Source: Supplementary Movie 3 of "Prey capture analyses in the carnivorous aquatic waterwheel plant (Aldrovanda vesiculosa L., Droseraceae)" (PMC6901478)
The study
The authors put live water fleas (Daphnia longicephala, Australian clone) into small water-filled cuvettes with a single cut-off snap-trap of an Australian ecotype of Aldrovanda vesiculosa, and film encounters at high speed to describe how animal and trap move.

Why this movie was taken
It is one of 14 recorded encounters (number 3), with a 3-day-old animal at about 3 animals per ml. Nothing is stained or labelled; it is a single-panel greyscale view through a horizontal stereomicroscope with LED light. The trap has two convex lobes joined by a midrib, each with an inner three-layered region, an outer one-layered region, an enclosure boundary between them and an infolded toothed rim; foliar bristles stand beside the trap. The animal has second antennae (used for swimming) and a tail spine. Recorded at 1,000 frames per second, played at 20; the file has 141 frames and may not cover the whole encounter. Scale bar 1 mm.

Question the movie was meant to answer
How do the water flea and the trap lobes move during the encounter, what contact occurs between them, and where does the animal end up?

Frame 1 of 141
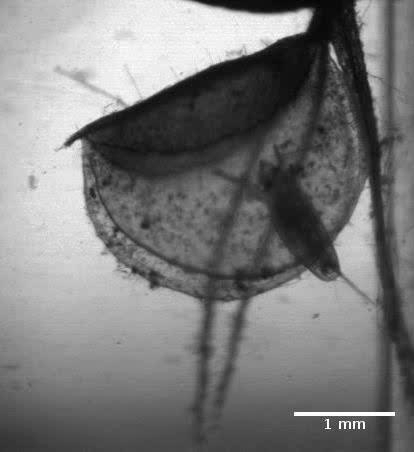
An Aldrovanda snap-trap is set, and a water flea is positioned at its mouth. The trap is a modified leaf blade whose two lobes hinge on a midrib. Their inner three-layered regions carry sensory hairs and digestive glands, and the thin outer regions meet to seal the trap after the snap. From other work, triggering moves water out of turgid cells along the midrib; with released elastic stress this bends the midrib, and the bending is amplified into a swing of the lobes within about 20-100 ms (PMC9330566). At 1,000 frames per second, the recording can test what the animal touches, how fast the lobes move, and whether it can escape.

The trap is open and seen almost side-on, so one lobe lies over the other and the mouth gapes mainly along the line of sight. The lobes' two rims show as two arcs up to nearly 0.3 mm apart; the band between them, only one lobe thick, lets more light through than the area where both lobes overlap. The dark zone along the midrib is where the inner regions overlap, ending at the enclosure boundaries; the speckled area beyond is the gland-bearing outer regions. The Daphnia, roughly 1 mm long, points its head and spread second antennae toward that inner zone, with its rear and tail spine still outside the rims. It is probably between the lobes, although one view cannot fix its depth. The sensory hairs are not resolved. Foliar bristles hang past the trap.

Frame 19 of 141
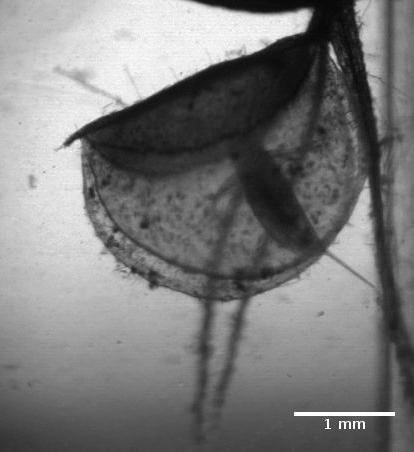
The water flea drives itself deeper into the trap with one swimming stroke, while the trap has not yet responded. For about the first 9 ms its body barely moves as the second antennae, still spread ahead and to the sides, begin to sweep back. The antennae then swing tailward and the body lunges headfirst by 0.3–0.4 mm in the next 9 ms, at about 40 mm/s. This is a power stroke: antennal muscles pull the branched, bristled antennae through the water, and drag on them pushes the animal forward.

The head now reaches the edge of the dark inner zone, where the lobes' three-layered regions begin, and the rear of the carapace has reached the rims, leaving mainly the tail spine outside. The head or antennae may be touching a lobe, but overlap in a side view cannot show it. The midrib, both rims and the enclosure boundaries hold their positions, so either no sensory hair has been bent enough to trigger the snap, or the signal is still in its latency before the motor cells act.

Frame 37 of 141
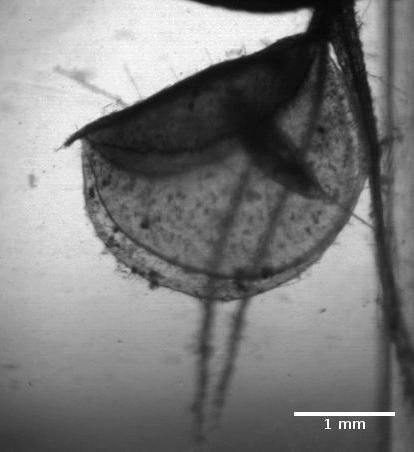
The water flea finishes its power stroke and carries its front end deep into the inner zone beneath the midrib, where its forward travel stops. Over the first 9 ms the rear of the carapace advances another 0.4 mm or so, at 40–50 mm/s, while the antennae sweep in along the flanks; one stays faintly visible beside the body. Over the last 9 ms advance fades and the body pivots, the tail end swinging outward by 0.1–0.2 mm. The head now lies between or against the three-layered regions, well past the enclosure boundaries, and only the outer part of the tail spine projects past the rims.

A small swimmer loses speed within milliseconds to viscous drag once thrust ends, so the slowing alone does not prove a collision. The turn fits the head pressing on a lobe or the midrib region, but unequal antennal thrust could also cause it. The animal is now where sensory hairs are expected, yet the midrib and both rims keep their lines, so the snap has not visibly begun; if hairs were touched here, their signal has not yet moved the trap.

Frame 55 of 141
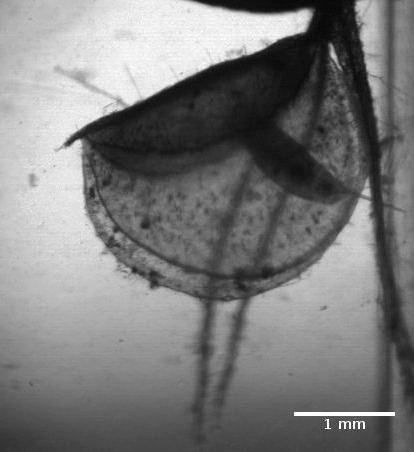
The water flea has stopped advancing; it now swings its antennae forward inside a trap that remains open. Through the translucent lobes, faint shadows of the second antennae leave the flanks at about 36–38 ms and swing toward the head; by about 44–50 ms one extends along the enclosure boundary and another points toward the midrib. This is the recovery stroke, and its drag explains why the body backs out: the rear of the carapace shifts about 0.2 mm toward the rims while the body turns by about 10°, quickly at first and then more slowly.

The antennae are thus spread through the inner zone, where sensory hairs are expected, so they are good candidates for touching one. Hairs themselves are not resolved, and contact remains unproven; the head pressing on a lobe would also help the turn.

The midrib, both rims and the enclosure boundaries still hold their shape. Either no hair has yet fired an effective signal, or the response is still in its delay.

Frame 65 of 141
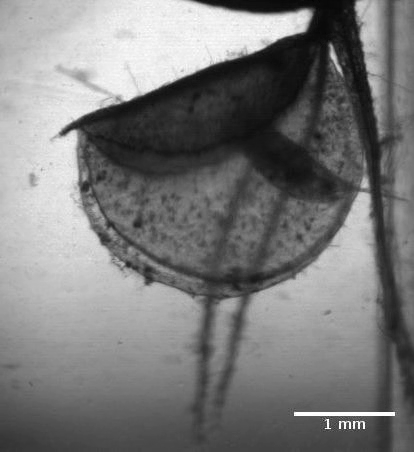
The trap now snaps: its motor cells have probably lost turgor, and the midrib begins to bend. For about 3 ms the trap is still; from about 58–59 ms the free end of the midrib lifts, accelerating until it has travelled roughly 0.1 mm. At the same time the two rims close on each other: the band between them shrinks from about 0.28 to 0.20 mm at its widest. One enclosure boundary also moves away from the midrib, as expected when a lobe swings up into the plane of view. Because most of the closing runs along the line of sight, these small shifts in the view stand for a much larger swing of the lobes.

The movement starts about 10–20 ms after the antennae spread through the inner zone and nearly 30 ms after the headfirst lunge ended. Either could have bent a sensory hair, with the delay covering signalling and turgor loss; the movie cannot choose between them.

The water flea makes no escape stroke. Its antennae are still spread as the movement begins, and its rear and tail spine turn only a little further.

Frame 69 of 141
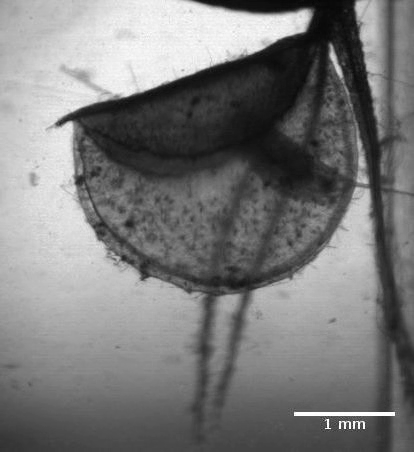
The snap reaches its peak speed and most of the closing happens: in 4 ms the gap between the two rims falls from about 0.20 to little more than 0.1 mm, while the free end of the midrib travels another 0.1 mm or so, at up to about 24 mm/s before it starts to slow. One enclosure boundary keeps moving away from the midrib, and many small glands of the outer regions come into sharper view, which fits a lobe swinging through the focal plane. Opposite rims approaching each other as the midrib bends support active closing; a whole trap pushed sideways would carry both rims the same way.

Probably the motor cells' turgor loss lets the midrib bend and release stored elastic stress, but this view cannot separate the two.

The water flea still makes no clear escape stroke. Its rear and tail spine shift slightly with the lobes, probably carried by them or by the displaced water. Glands now show across its rear and its outline turns patchy, as a lobe closes in front of it.

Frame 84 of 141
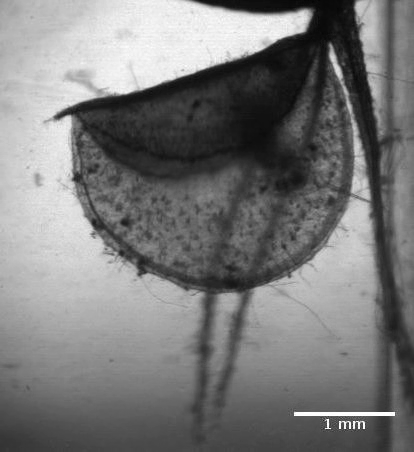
The trap finishes its snap, and the water flea then pushes itself farther into the closed space. By about 72 ms the two rims lie within 0.1 mm or less of each other along most of the mouth, some 14 ms after the first movement, and they tighten only slightly afterwards. The midrib has gone from bowed outward to slightly bowed inward, so it has bent and not just tilted. A sudden slowing is what rims meeting would produce.

The animal's rear moves headfirst by 0.3–0.4 mm, mostly between about 69 and 80 ms, and then stops. This burst resembles the first power stroke, so a second antennal beat is likely, although the sweep itself is hidden; the moving lobes and water may also carry the body. If it is an escape attempt, it is aimed into the trap. As it advances, the midrib's free end shifts another 0.04 mm or so, perhaps pushed by the animal. The tail spine swings and comes to rest across the rims at about 80 ms.

A thin filament at the rim swings outward, probably in water squeezed out by the closing lobes or pushed by the animal.

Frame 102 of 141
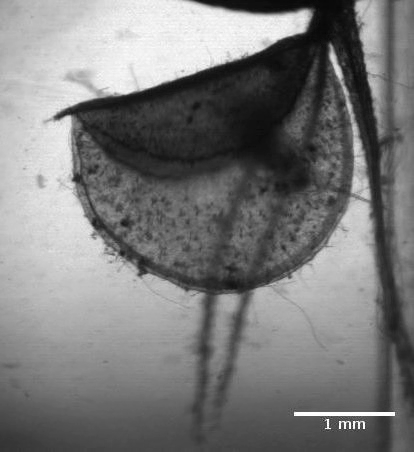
The trap stays shut and the water flea, deep inside, resets its antennae without another power stroke. Over 18 ms the midrib, the enclosure boundaries and the paired rims keep their lines; the snap has ended, and the lobes neither reopen nor visibly tighten.

Through the lobes, faint antennal shadows move forward at about 88–97 ms and spread again in the inner zone. This is a recovery stroke, which implies that the antennae had swept back during the burst before it. The animal's rear moves toward the rims by no more than about 0.1 mm, as recovery drag or slight rolling would do. The part of the tail spine outside the rims holds nearly still although the antennae move, so the closed rims may be gripping it.

The filament at the rim swings partly back, as expected if the outflow is dying down. Sensory-hair contact cannot be seen.

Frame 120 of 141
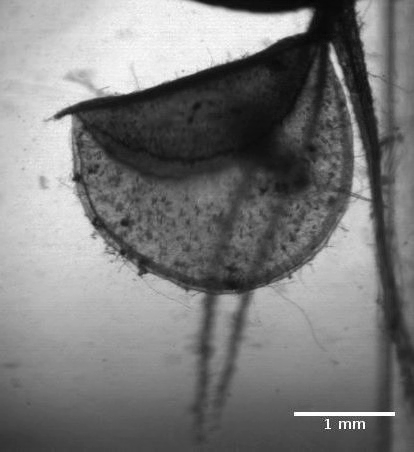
The encounter stays in its pause: for another 18 ms the closed trap does not measurably move, and the water flea's body barely does. The midrib, the enclosure boundaries and the paired rims hold their lines, nearly 50 ms after the rims came together. In known traps the fast snap is followed by a much slower narrowing that presses the outer regions together; no such tightening is measurable here, as expected in so short a time.

The animal's rear stays as a dark shadow beside the inner zone, without struggling, and its antennae remain spread, drifting only slightly. The tail spine still crosses the rims and its outer part stays put, which fits a spine held between the rims. The animal's two bursts began about 60 ms apart, so its stillness could also be the pause between antennal strokes and does not show that its body is pinned.

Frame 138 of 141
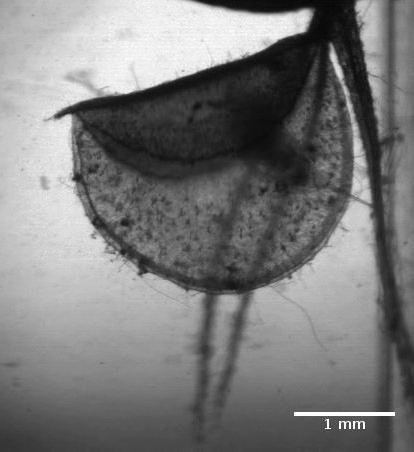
The trap remains shut while the water flea stirs slightly inside it. From about 128 ms its shadow darkens on the side toward the petiole, and faint streaks in the inner zone, probably the second antennae, shift; a dark streak appears through the lobe near the animal's front end. The body is probably rolling or the antennae starting to move, but the tissue hides which. The rear stays within a few hundredths of a millimetre of its place, so no power stroke has carried the body. At the earlier rhythm a third beat would be about due, so this could be its start.

The midrib, the enclosure boundaries and the paired rims hold their lines, so this stirring does not force the lobes apart. Outside the rims the tail spine shifts by only about 0.03 mm. With three frames left, the animal lies deep between closed lobes, its front half or more in the inner zone; what it touched to spring the trap remains unproven.

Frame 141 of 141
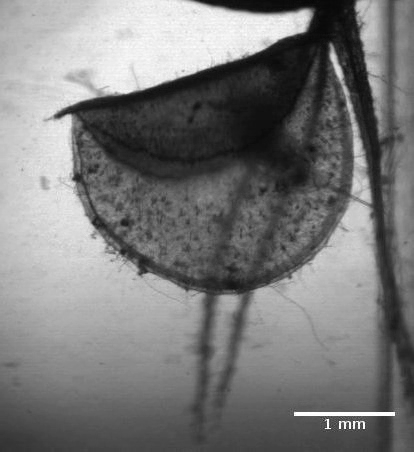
Neither partner moves measurably in these last 3 ms. The midrib, the paired rims and the enclosure boundaries keep their lines, and the animal's shadow in the inner zone stays put, so the stirring I took as a possible start of a third antennal beat has not become a power stroke. Three milliseconds is too short to rule one out.

The recording therefore ends with the water flea shut between the lobes, where two headfirst bursts carried it, and with its tail spine still crossing the rims. The snap itself took about 14 ms, some 70–80 ms ago, and has not reversed. The authors list this encounter as a successful capture, which fits. No sensory-hair contact was resolved, so the trigger stays open: the lunge or the forward sweep of the antennae in the inner zone are both possible. The movie shows closing and enclosure; it ends too early to show any later tightening, digestion or escape.

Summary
An Aldrovanda trap turns a small midrib deformation into a larger swing of its lobes. In known snaps, water leaves turgid cells along the midrib and stored elastic stress is released; the bending midrib closes the lobes within 20–100 ms (PMC9330566). Here the water flea entered headfirst on one antennal power stroke (about 9–30 ms), then swung its antennae forward inside the lobes' inner zone (about 36–50 ms) while its body turned and backed out slightly. The trap snapped from about 58 to 72 ms: the midrib's free end rose roughly 0.2 mm, the midrib went from bowed outward to slightly bowed inward, and the two rims converged. The animal advanced another 0.3–0.4 mm by about 80 ms, reset its antennae at about 88–97 ms, and trap and body were nearly still until 140 ms.

The trap is seen almost side-on, with one lobe over the other, so most of the closing runs along the line of sight and looks small.

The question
The movie answers most of it. The animal's path is clear: headfirst entry (frames 1–37), turning and slight backing (37–55), and a second inward advance (69–80). The lobes' movement shows in the gap between their rims, which falls from nearly 0.3 mm to less than 0.1 mm at its widest, mostly within 14 ms; the rims then stay together through frame 141. Contact is only partly answered: the head and both antennae lie in the inner zone before the snap, but neither sensory hairs nor their bending is resolved. The animal ends shut between the lobes, mostly in the inner zone, its tail spine crossing the rims. The authors list the encounter as a successful capture; later tightening or escape was not recorded.

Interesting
1. The midrib's middle shifts by less than 0.1 mm relative to its ends, yet its curvature reverses as the rims meet. That fits amplification of a small midrib bend into a large lobe swing. I am fairly sure of the bending and the convergence; the true lobe angle is hidden. Two-view recordings would measure both.

2. The antennae spread through the inner zone 10–20 ms before the trap moves, while the lunge ended nearly 30 ms before. The antennal recovery stroke, and not only the entry, may have tripped the trap. Confidence is low, because hairs are not visible. Touching single hairs with a fine probe and timing the delay would separate the two.

3. The animal's second advance starts late in the snap and carries it inward, and its antennae swing forward again afterwards. It may be the next beat of a routine rhythm rather than an escape, partly helped by moving lobes or water. The tail spine then holds almost still across the rims, as if gripped. Confidence is moderate for the beat and low for the grip. Compare stroke timing in open water and around closure, with passive beads as a control.

